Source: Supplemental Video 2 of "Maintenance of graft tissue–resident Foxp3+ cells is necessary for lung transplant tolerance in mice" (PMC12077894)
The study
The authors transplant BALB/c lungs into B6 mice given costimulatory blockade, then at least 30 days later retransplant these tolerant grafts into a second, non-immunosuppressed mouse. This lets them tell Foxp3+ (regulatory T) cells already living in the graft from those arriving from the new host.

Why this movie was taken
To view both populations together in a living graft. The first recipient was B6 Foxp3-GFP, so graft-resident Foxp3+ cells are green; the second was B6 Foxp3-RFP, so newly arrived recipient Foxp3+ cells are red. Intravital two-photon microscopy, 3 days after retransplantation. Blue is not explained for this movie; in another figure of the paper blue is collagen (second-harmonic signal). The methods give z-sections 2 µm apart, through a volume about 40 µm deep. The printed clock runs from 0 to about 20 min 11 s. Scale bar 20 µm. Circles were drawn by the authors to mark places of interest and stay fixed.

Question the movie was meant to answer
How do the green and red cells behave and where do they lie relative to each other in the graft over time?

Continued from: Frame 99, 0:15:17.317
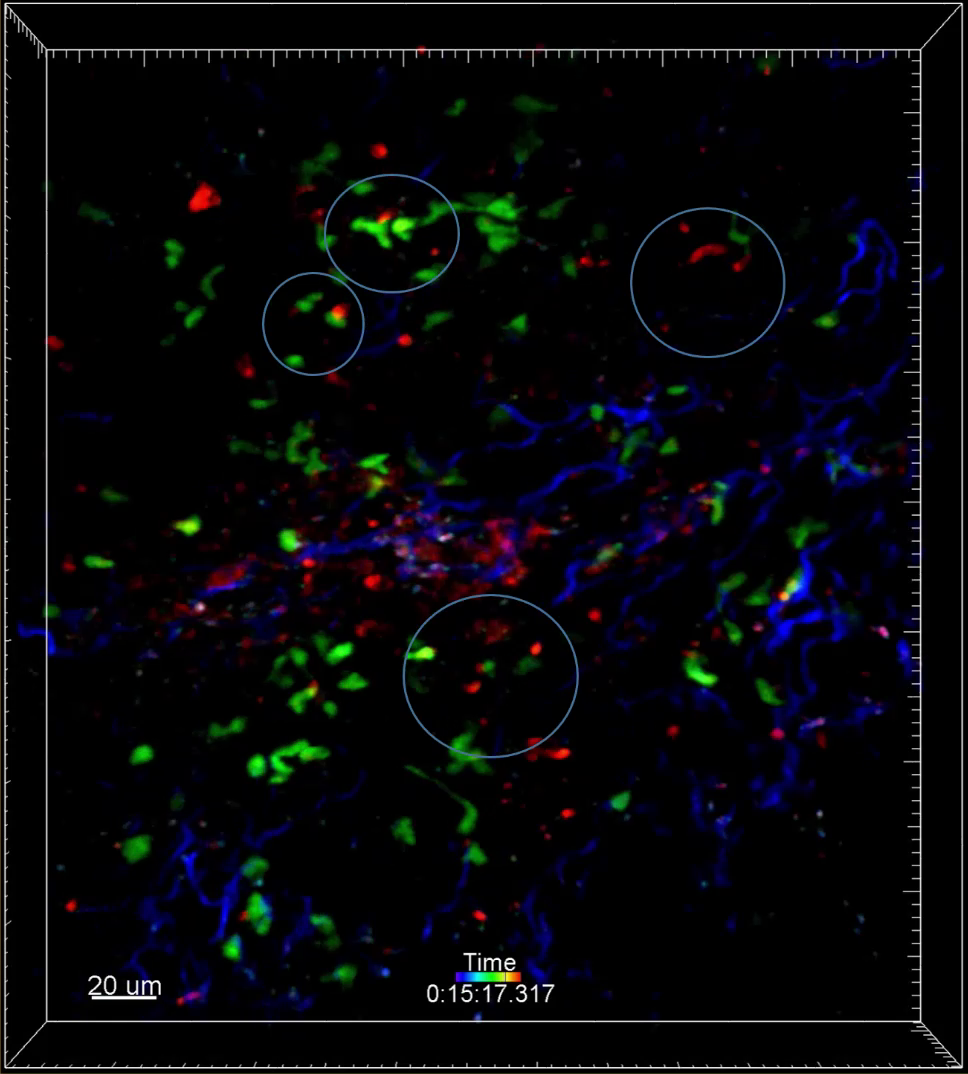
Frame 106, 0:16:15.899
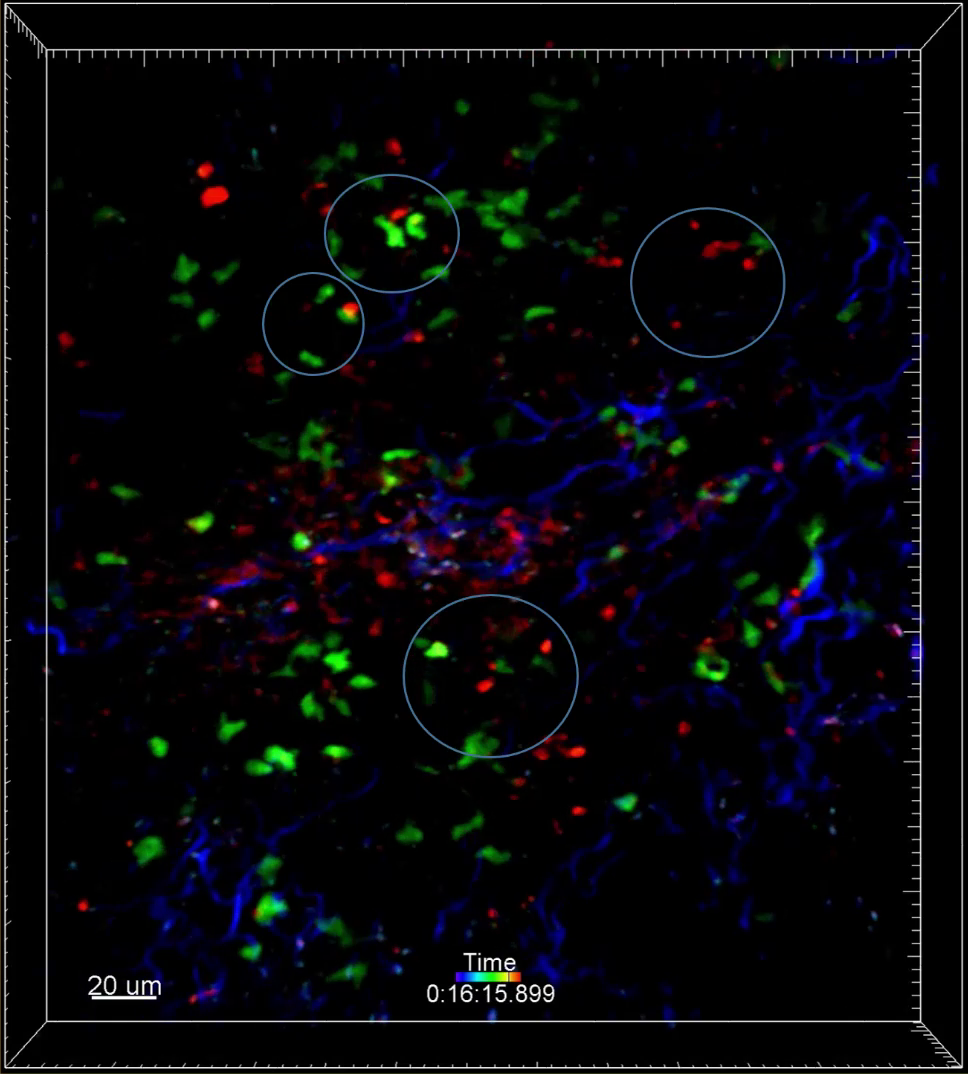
Residents continue crawling through neighbourhoods that hold newcomers, and at least one newcomer changes shape strongly. In the upper left, the bright RFP+ body stretches upward, then resolves into a large and a smaller body about 8 µm apart. This could be one cell with a thin waist pushing its front ahead, or two cells that had been touching; division is possible but not demonstrated.

In the rightmost circle, the resident that had withdrawn turns back toward the same newcomer, whose visible body has shrunk, so their separation was temporary. In the lowest circle, a small newcomer stays against the resident it adjoined.

Below the lowest circle, a resident's long, thin tail fades from view as its body shortens, probably rear retraction, and a curved chain of residents separates into smaller groups. By the right-hand fibres, another resident appears ring-shaped, perhaps bent around an unlabelled cell.

The smallest circle's pair shifts together with the tissue by about 3–4 µm, and the upper-left circle's newcomer stays against its contracting resident cluster. The right-fibre pair loses most of its overlap within about 20 seconds, so contact there was brief or only apparent. The newcomer-rich layer in the fibre band remains visible, consistent with a sustained depth shift.

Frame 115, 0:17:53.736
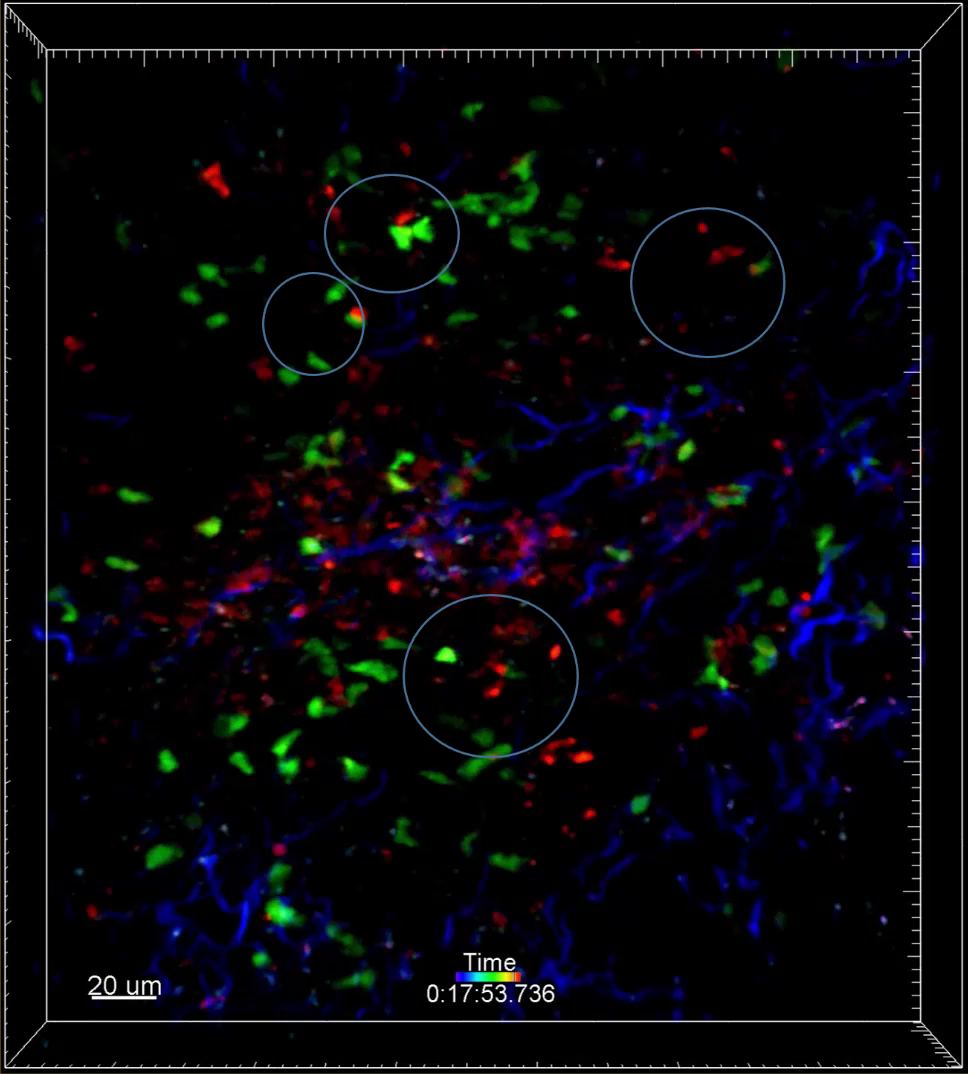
A newcomer now crawls: the two RFP+ bodies at the upper left rejoin within about a minute, and the larger one follows the smaller, ending as one wedge-shaped body. Its centre has moved about 4 µm beyond tissue drift. This argues against division and fits one cell pulling its rear through a narrow waist, though two cells touching again cannot be excluded. Other newcomers reshape without travelling. In the lowest circle, an RFP+ bridge forms between two bodies and then thins, and just outside it a newcomer extends an arched process toward its neighbour.

Residents still do most of the crawling. In the rightmost circle, the resident returns to the newcomer it had left, after about 6 µm of movement beyond the tissue's own 2–3 µm drift, and overlaps it from about 17:15. The same two cells have thus met, parted and met again, which favours a shared local niche over a chance passing. Left of the lowest circle, clustered residents spread and elongate. The smallest circle's pair stays joined, and the upper-left circle's newcomer remains against its compact resident cluster.

Diffuse RFP signal, faint since the last depth shift, strengthens among residents left of the lowest circle and beside the former ring-shaped cell, which has opened. Further slow depth change or autofluorescence fits this better than recruitment.

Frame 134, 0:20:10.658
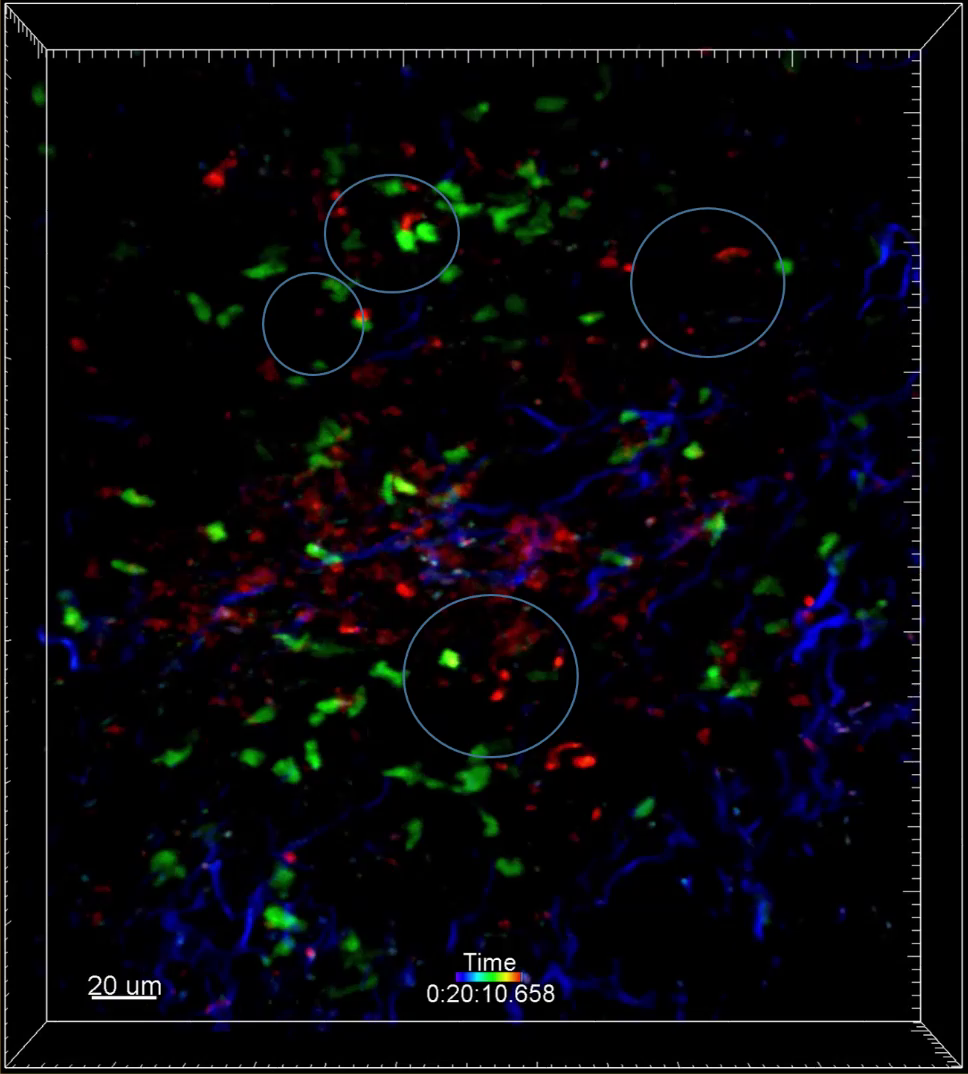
Residents end the movie still crawling between newcomers, while one pair stays joined to the last frame. In the rightmost circle, the resident keeps overlapping its newcomer until about 18:30, then moves off, ending about 6 µm beyond tissue drift, while the newcomer's signal fades. The second meeting thus lasted only a minute or two, or the newcomer left the imaged depth. The smallest circle's pair only drifts with the tissue, having been neighbours for about 20 minutes. The upper-left circle's newcomer lengthens but stays against its residents.

Newcomers remain local yet active: RFP+ bodies in the lowest circle bridge and separate again, and draw away from the resident beside them. Just outside it, one keeps its arched process held over a neighbour, stopping about 2–3 µm short, so reaching is visible but joining is not. A resident left of that circle stretches toward it, then shortens with little net travel, as if probing.

Together this shows shared neighbourhoods with often intermittent, sometimes lasting proximity. Residents may help hold or instruct newcomers, or both may gather around the same unlabelled antigen-presenting cells; the movie cannot separate these or show suppression.

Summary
A tolerant lung allograft keeps its own Foxp3-GFP+ regulatory T cells, and three days after retransplantation Foxp3-RFP+ cells from the new host lie among them. Both populations flank and enter a band of probable collagen, perhaps around an airway or vessel. Residents do most of the travelling: they elongate, retract and crawl at up to about 6 µm/min. Tracked over about 156 seconds with tissue drift removed, they move a median of 3.4 µm, against 1.1 µm for newcomers. Newcomers still reshape and reach out, and the bright one at the upper left shifts about 13 µm over the movie.

Residents make and break most apparent contacts, sometimes with the same partner. In the rightmost circle, one pulls itself onto a newcomer by 6:49, loosens by 9:26, works partway round it by 12:21, withdraws after about 13:40 and overlaps it again by 17:53. In contrast, the smallest circle's pair stays adjacent or overlapping for about 20 minutes. RFP signal in the fibre band falls by about two thirds by 14:57 while collagen signal also weakens and bright newcomers do not; at 15:17 both populations and fibres brighten together. Both changes fit shifts in depth better than departure or recruitment. In other systems, regulatory T cells suppress through contact and cytokines; this movie reports neither.

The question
Resident and recipient Foxp3+ cells share the same graft regions, often within a cell or two of each other. Residents tend to crawl and revisit, newcomers tend to stay local, and their apparent contacts range from under a minute to about 20 minutes. The movie answers this partly. Intermingling is clear from 0:00 to 20:10; repeated approach is best seen at 6:49, 12:21 and 17:53 in the rightmost circle, and lasting proximity in the smallest circle at 0:00, 6:49, 12:21, 16:15 and 20:10. Projection through depth leaves membrane contact uncertain. When newcomers are displaced at random within their surroundings, they touch residents about as often at most times, with a modest excess at some times that depends on how cells are outlined. Crowding could therefore explain many contacts, and nothing shows that residents attract, instruct or suppress newcomers.

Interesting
1. Residents are more mobile than newcomers. Newcomers might be arrested by antigen or adhesion, or some may still be inside vessels. Fairly high confidence for the difference here (97 resident and 34 newcomer tracks in one movie), low for the cause; some stationary RFP+ objects could be autofluorescence, and tracking was in projection. Track in three dimensions, label vessels and swap the reporters.

2. One pair lasts, and another parts and meets again, while other encounters are brief. A shared antigen-presenting cell or selective adhesion could hold such pairs. In the same study's companion movie, newly arrived Foxp3+ cells lie among dense CD11c+ cells of bronchus-associated lymphoid tissue, so a shared cell is plausible. Confidence is high for persistent proximity, low for mechanism. Add a CD11c reporter, block MHC II or LFA-1, and compare contact times with randomised positions in three dimensions.

3. RFP signal is dense but fragmented along the fibre band (0:00, 16:15, 20:10). This could be a perivascular or peribronchial entry niche for newcomers, or autofluorescence and cell fragments. Low confidence, because the signal changes with apparent depth. Image grafts in hosts without the RFP reporter, separate the signals spectrally, label vessels and airways, and stain the same region for Foxp3 and RFP.

